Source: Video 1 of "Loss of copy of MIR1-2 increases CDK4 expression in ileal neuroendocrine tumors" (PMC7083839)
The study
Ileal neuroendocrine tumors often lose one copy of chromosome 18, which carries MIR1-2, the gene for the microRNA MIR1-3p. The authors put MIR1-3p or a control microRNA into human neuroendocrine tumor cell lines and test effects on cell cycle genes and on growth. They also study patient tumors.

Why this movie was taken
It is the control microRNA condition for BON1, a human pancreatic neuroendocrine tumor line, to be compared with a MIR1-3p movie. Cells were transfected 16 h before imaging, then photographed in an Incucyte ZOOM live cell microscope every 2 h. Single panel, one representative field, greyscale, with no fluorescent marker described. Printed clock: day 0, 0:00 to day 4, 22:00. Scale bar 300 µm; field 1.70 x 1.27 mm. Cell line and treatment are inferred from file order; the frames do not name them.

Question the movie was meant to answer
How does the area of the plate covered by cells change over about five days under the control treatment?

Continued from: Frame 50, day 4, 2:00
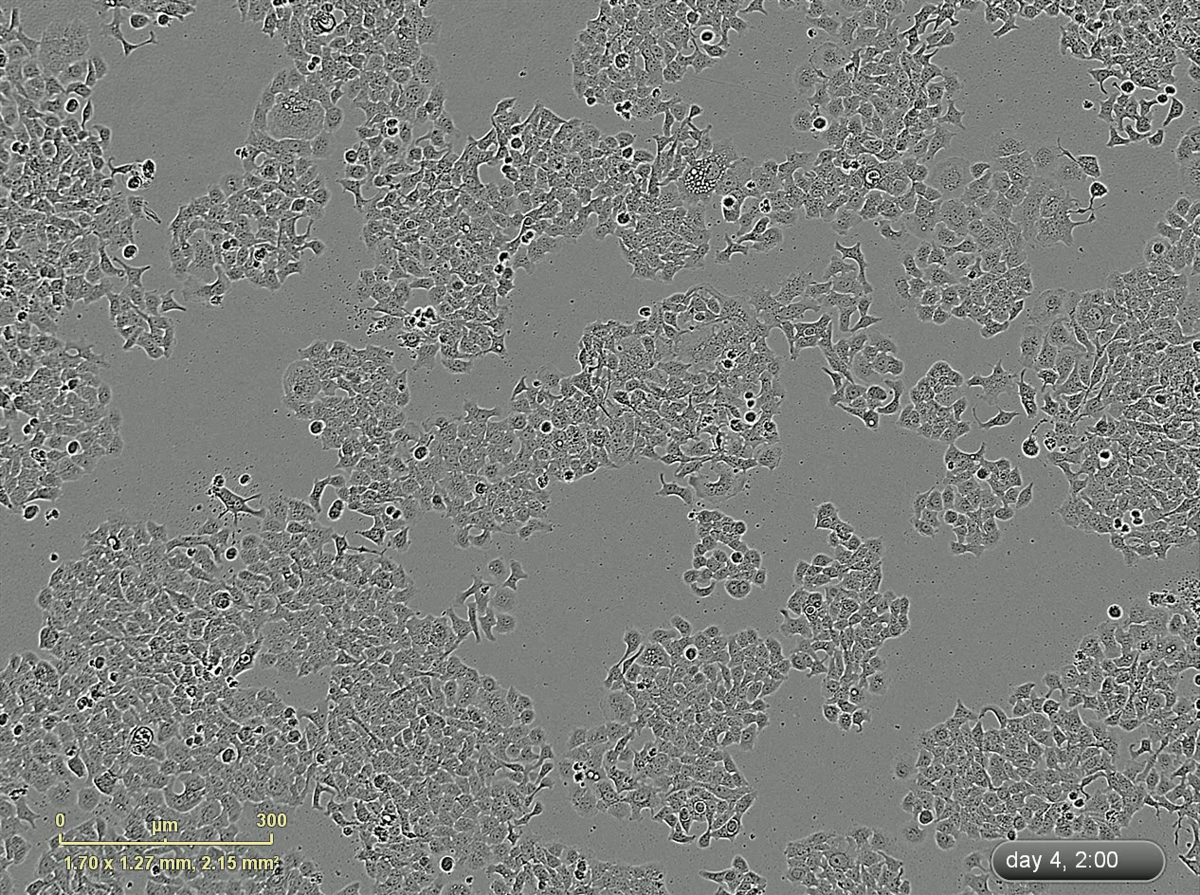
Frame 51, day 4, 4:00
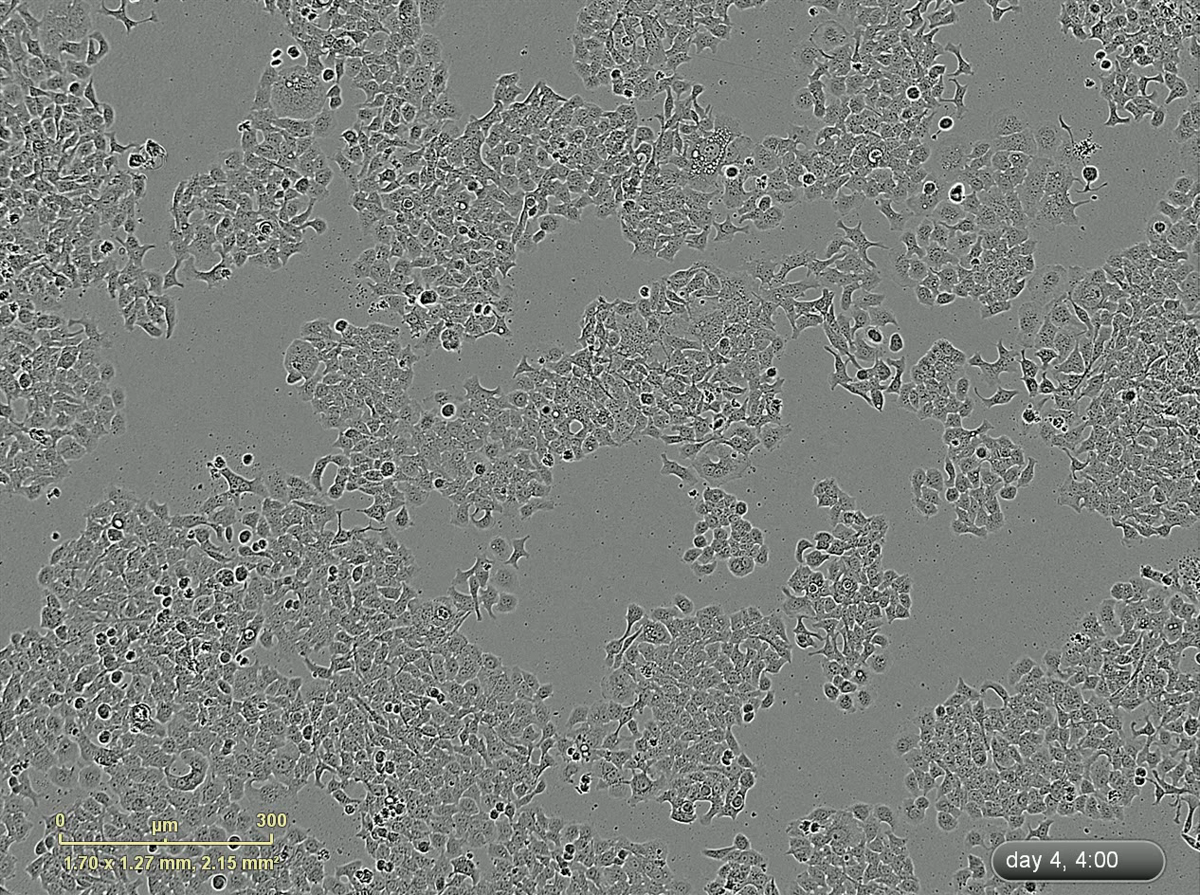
Another division round is probably beginning inside the dense lower-left patch, where many scattered cells have rounded within two hours while their neighbours stay spread. Respreading would confirm mitosis; stress could look the same for now. The rounded cells are dispersed through the patch rather than confined to one small island, as expected once several families with different timing have merged.

Right of the central sheet, two cells of the spindly strand have become compact ovals, also probably before division. The island below them has opened a cleft as some of its cells rounded, again suggesting contraction pulling at weaker contacts.

Death continues locally: near the upper right, an angular cell has become a speckled cluster, probably apoptotic, and a round cell trailing a thin process beside the right-hand sheet has turned irregular and mottled. The foamy cell in the upper central sheet persists, flatter and less sharply vacuolated, so its stress has not yet proved fatal. Covered area still rises by about two percentage points, to nearly 70 percent, despite the rounding.

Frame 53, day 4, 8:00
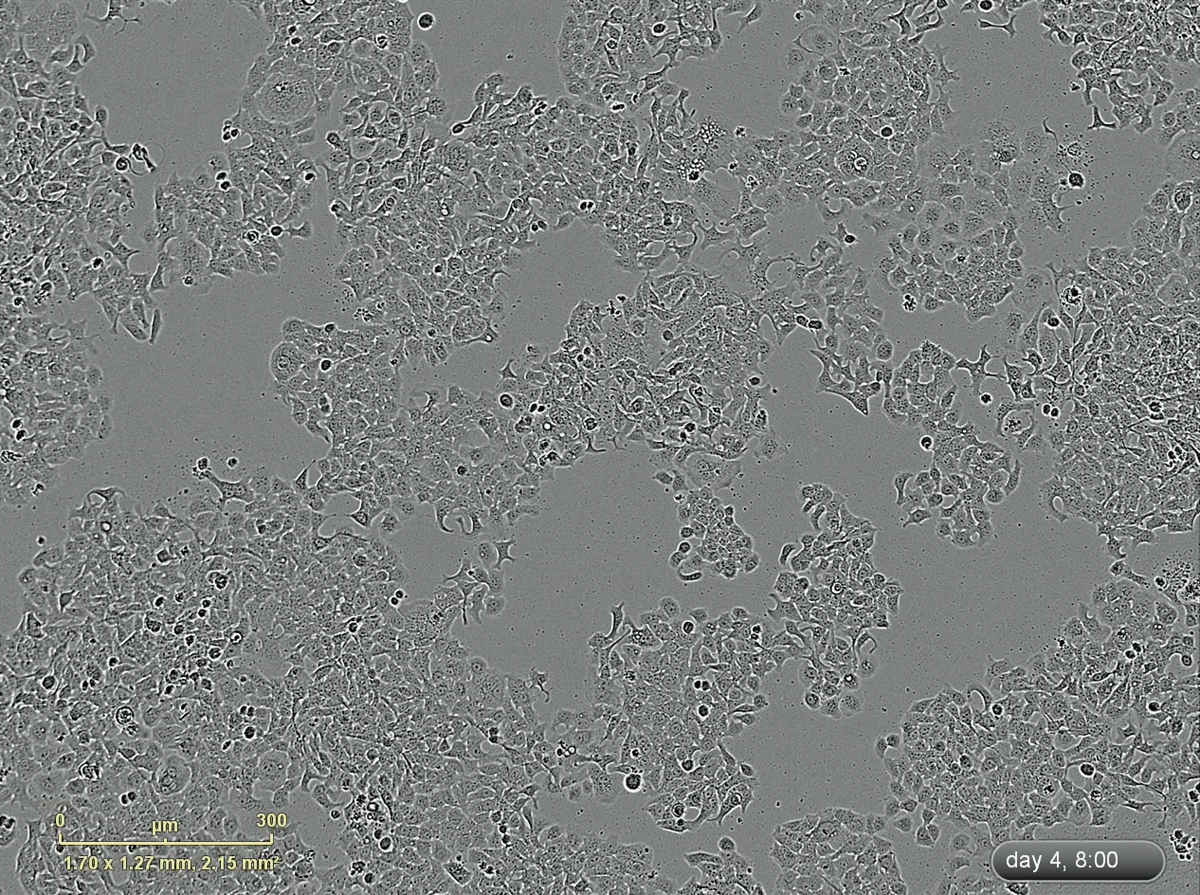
Most of the cells that rounded in the dense lower-left patch were probably dividing: by 6 h many had respread, which favours mitosis over stress. A different set of scattered cells is rounded by 8 h, so this merged patch now cycles almost continuously instead of in clear bursts. Its internal bay, still open at 6 h, is now nearly filled by thin, flat cells, probably through spreading from its edges as much as from added cells.

Elsewhere, the compact ovals in the strand right of the central sheet have flattened, and the strand is broader and better joined to its neighbours, consistent with division and renewed adhesion. The column below it now reaches the lower-centre sheet.

Losses remain local. The foamy cell's area in the upper central sheet is now a speckled cluster beside a thin, flat cell, so it may be breaking up after all. The mottled round cell near the upper right persists among fragments. Cover is about 73 percent, without a plateau.

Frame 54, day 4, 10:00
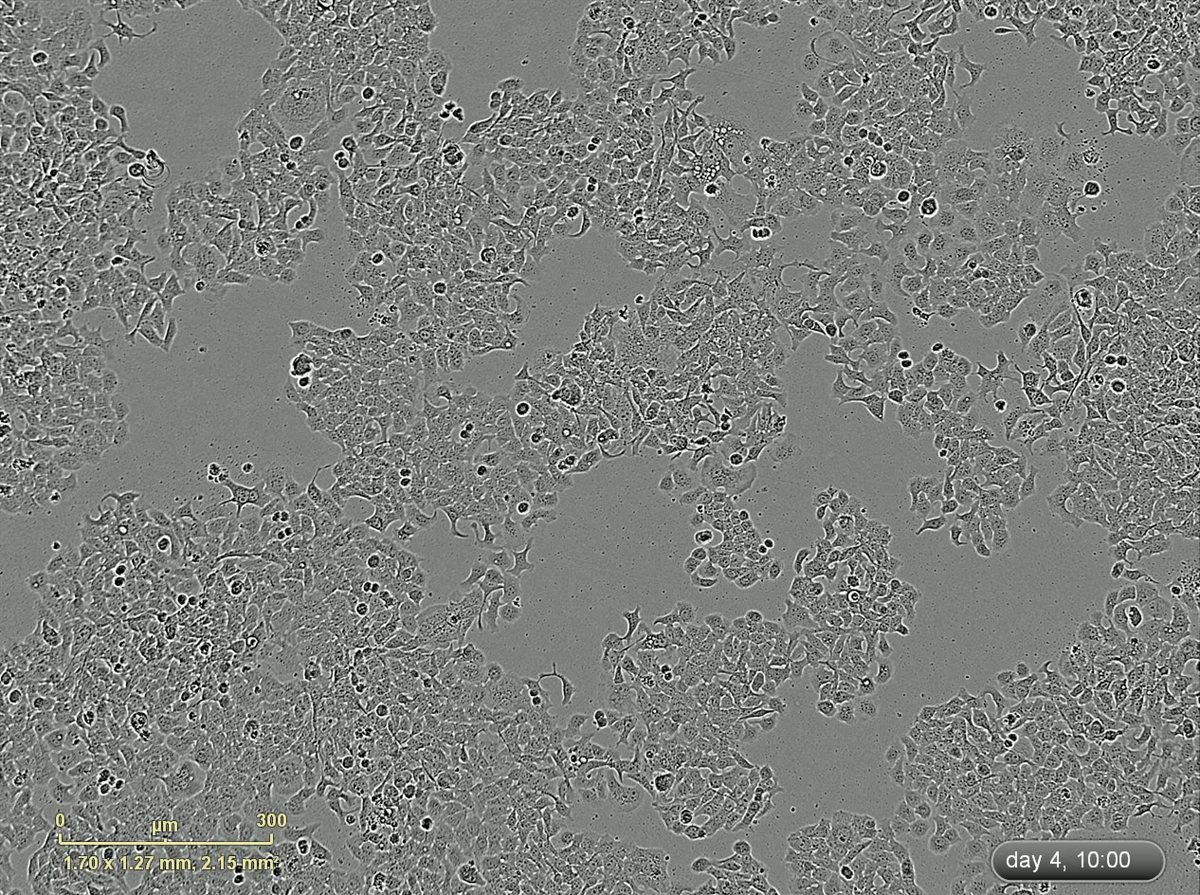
The dense lower-left patch is still dividing nearly continuously, and several of its cells have probably just split: small, tightly paired round bodies, the size expected of daughters that have not yet respread, now stand where cells were flat two hours ago, while many of the earlier rounded cells have flattened. In its lower part, one irregular, bright cell has become a cluster of four small bodies, which could be a multipolar division or apoptotic fragmentation.

Respreading is again closing gaps, as the ring-like group just left of the right-hand sheet has flattened across its internal space. On the left margin of the sheet left of centre, a broad flat cell has given way to bright, unequal bodies, so it is either dividing abnormally or dying. The speckled debris of the foamy cell persists, as expected for slow clearance.

Cells now cover about three quarters of the field, and growth continues into the remaining bare plate at about one percentage point per hour.

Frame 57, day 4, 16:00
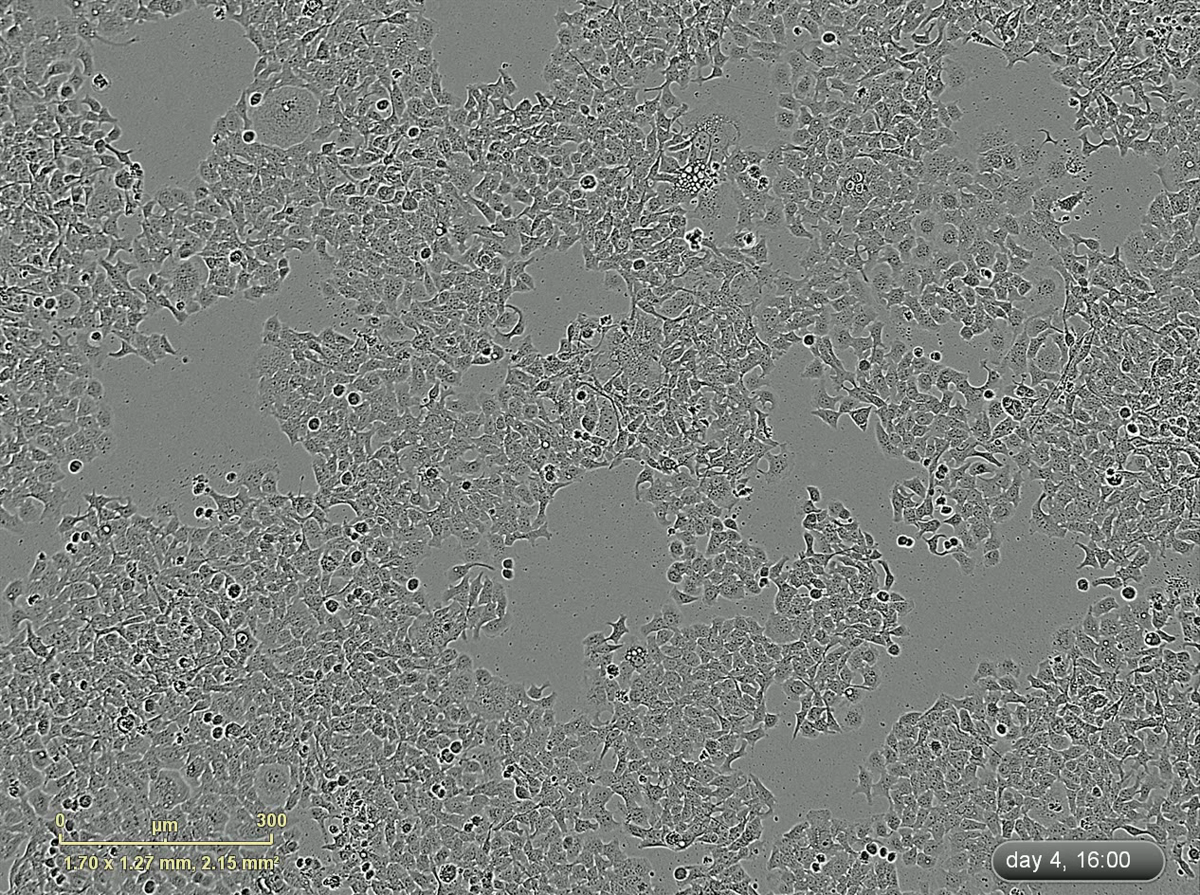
The culture is still dividing, and the separate sheets are becoming one network as remaining bare plate is enclosed. Cells now cover about 81 percent, with no clear plateau. The dense lower-left patch has joined the lower-centre sheet broadly, and the middle groups right of centre have closed most of the channel to the right-hand sheet. Just above the centre, the enclosed pocket has roughly halved in area, while the larger bay farther left has shrunk less, probably through margin protrusion and added daughters.

The bright bodies on the left-of-centre sheet's margin were gone within two hours and the edge became flat and advanced; respreading fits best, though detachment remains possible. At the lower tip of a right-hand group, cells rounded only by 16 h, probably a new division burst.

Abnormal cells persist. The giant flat cell at upper left is now about 100 µm across with a clear outline and may be polyploid. A round cell in the upper right group flattened around several round inclusions lasting at least 4 h, suggesting vacuoles or engulfed cells. The foamy cell's site has gained bright vesicles, supporting slow degeneration.

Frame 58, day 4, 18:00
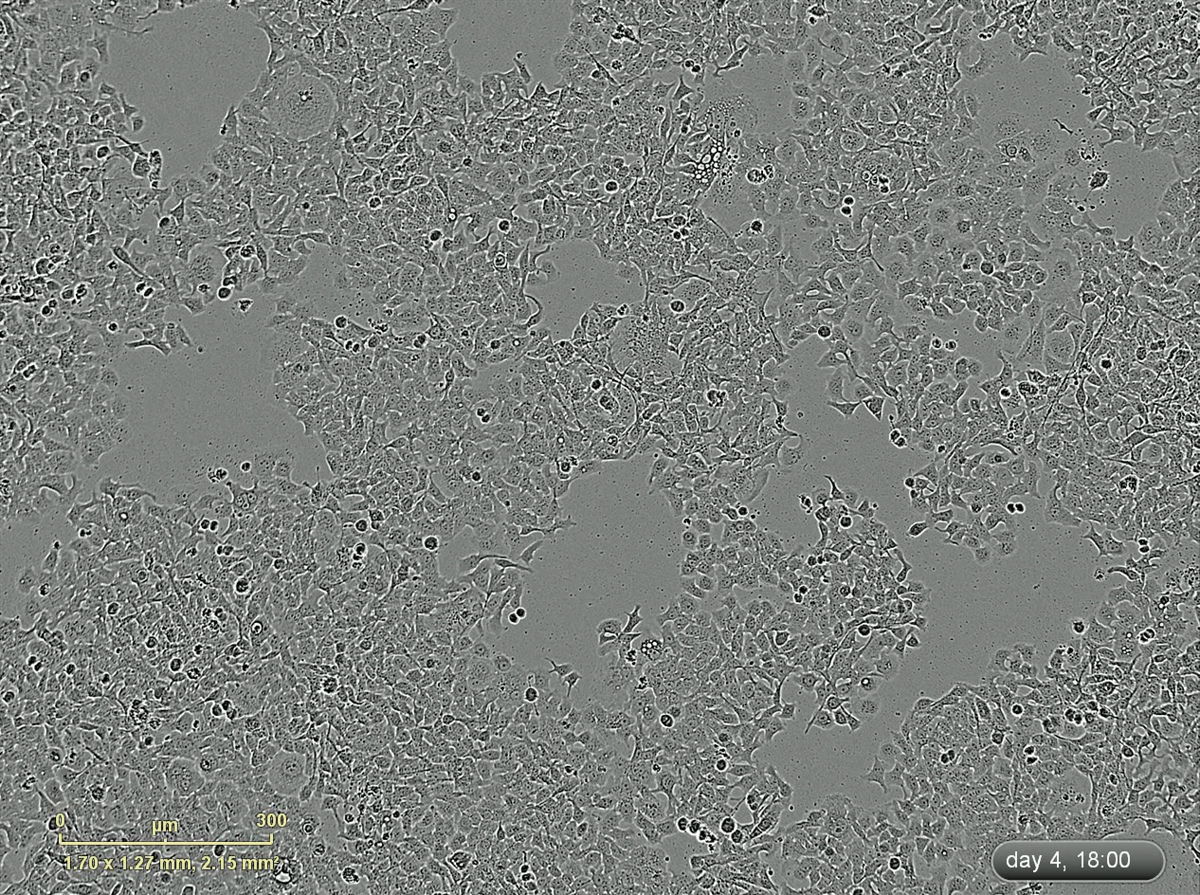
The culture continues to divide in small local bursts, and over these two hours respreading and advancing margins lift cover by about two percentage points to about 83 percent, still without a clear plateau. At the lower tip of the right-hand group, most cells that were rounded at 16 h have flattened and one edge pair is now an elongated cell, which supports division over stress. A new tight, rounded pair stands at that tip, probably fresh daughters. Several cells in the lower-centre sheet have rounded near its bottom margin, so another burst may be starting there.

Losses continue beside these divisions. Near the upper right, the spiky, speckled cell has contracted into a compact bright body with fragments nearby, as expected for late apoptosis. At the right-hand sheet's lower edge, a round cell has been replaced by a small broken body, so it probably died instead of dividing. The foamy remains, the inclusion-bearing cell and the giant cell all persist, and the giant cell has not divided.

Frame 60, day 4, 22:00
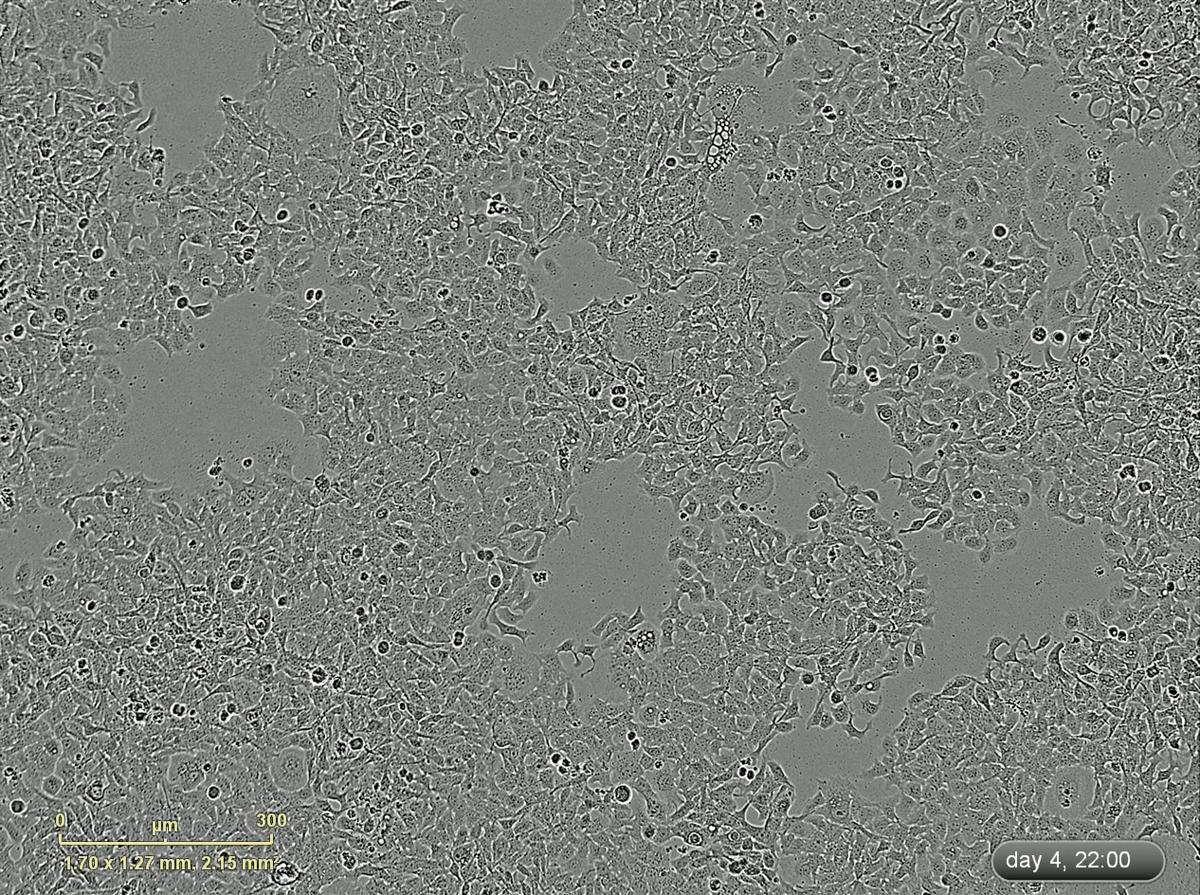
The control culture ends the movie still dividing, with cover near 87 percent and no clear plateau. The cells that had rounded near the lower-centre sheet's bottom margin had respread by 20 h and largely filled the gap there, confirming that burst. Another group rounded near the right-hand group's lower tip at 20 h and was mostly flat by 22 h. Advancing edges also narrowed the central pocket.

In the right-hand sheet, a large flat cell had rounded into one oversized sphere by 20 h, beside a neighbour that was also round. At 22 h three round bodies stand there, one of them where the neighbour stood, so the sphere has most simply given two. This suggests an enlarged cell dividing in two; a three-way division or fragmentation is possible but not needed.

The giant upper-left cell remains undivided. The inclusion-bearing cell has become a cluster of bright round bodies, so it may be dying, and the foamy remains persist. Over five days cover rose from about 7 to about 87 percent, so gains clearly outpaced such losses; it has gained about one percentage point per hour since day 3.

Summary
The culture, taken to be control-transfected BON1, expands as cells attach, spread, round to divide and respread beside their sisters, so singles become cohesive islands. At day 0, 0:00, scattered cells and small islands cover about 7 percent of the plate. Division is visible within the first 10 h, so transfection did not broadly arrest the population.

Through days 1 and 2, local bursts of rounding usually reverse within 2 to 4 h, as expected of mitosis, though chromosomes are not resolved. Contracting sheets open gaps that respreading cells close; the central arch open at day 2, 0:00 was continuous by 2:00. From day 0, 22:00 onward, protruding margins meet and islands fuse, probably through E-cadherin, which BON cells express strongly (PMC7140066). By day 4, 4:00 large sheets dominate, and division in the merged lower-left patch has become nearly continuous. By day 4, 22:00 one network surrounds the remaining bare pockets. Probable apoptosis and slow degeneration occur throughout, becoming more visible from day 3, but gains far exceed losses.

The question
Covered area rises continually and substantially. Segmenting cell texture in every frame gives about 7 percent at day 0, 0:00; 23 at day 2, 0:00; 38 at day 2, 22:00; 69 at day 4, 4:00; and 87 at day 4, 22:00, with an uncertainty of about one point at the start and two to three later. Area doubled about every 28 h over the first two days. From day 3 the doubling time is nearer 40 h, although the plate still gains a steady one percentage point or so per hour. Proportional growth therefore slows as free margin is used up and cells pack, without a plateau. None of these values is a cell cycle time, because spreading, packing and death also change area.

The movie answers the question well for this field, but it is one representative field and cannot give variation across the plate. By itself it cannot show what MIR1-3p does.

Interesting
1. Early islands often divide in bursts, whereas the merged patch divides almost continuously. Sister cells may share cycle timing that is diluted by fusion; shared local conditions could do the same. The bursts are fairly certain, the cause is not. Lineage tracking with a FUCCI cell cycle reporter would separate these explanations.

2. Giant flat cells appear and persist. The one at upper left grew from about 60 µm across on day 2 to about 100 µm on day 4 without visibly dividing. A large cell in the right-hand sheet rounded and most simply gave two bodies beside an already rounded neighbour. Failed cytokinesis and polyploidy are possible, and BON1 lacks functional TP53 (PMC5827037), which could let such cells persist; confidence is moderate for abnormal cells, low for mechanism. Histone and tubulin reporters with DNA content measurement would test this, with untransfected cells showing whether transfection contributes.

3. One cell stayed round for about 56 h, from day 0, 6:00 to day 2, 14:00, developed a curved internal boundary, then became angular and vesicle-filled. Another compact single cell, in the upper-left gap, stayed undivided from day 0 and broke up on day 3. Arrest, vacuolation or an engulfed neighbour could explain the first. The persistence is clear, the mechanism is not. Mixing differently labelled cells, with membrane, lysosome and viability dyes, would distinguish these.

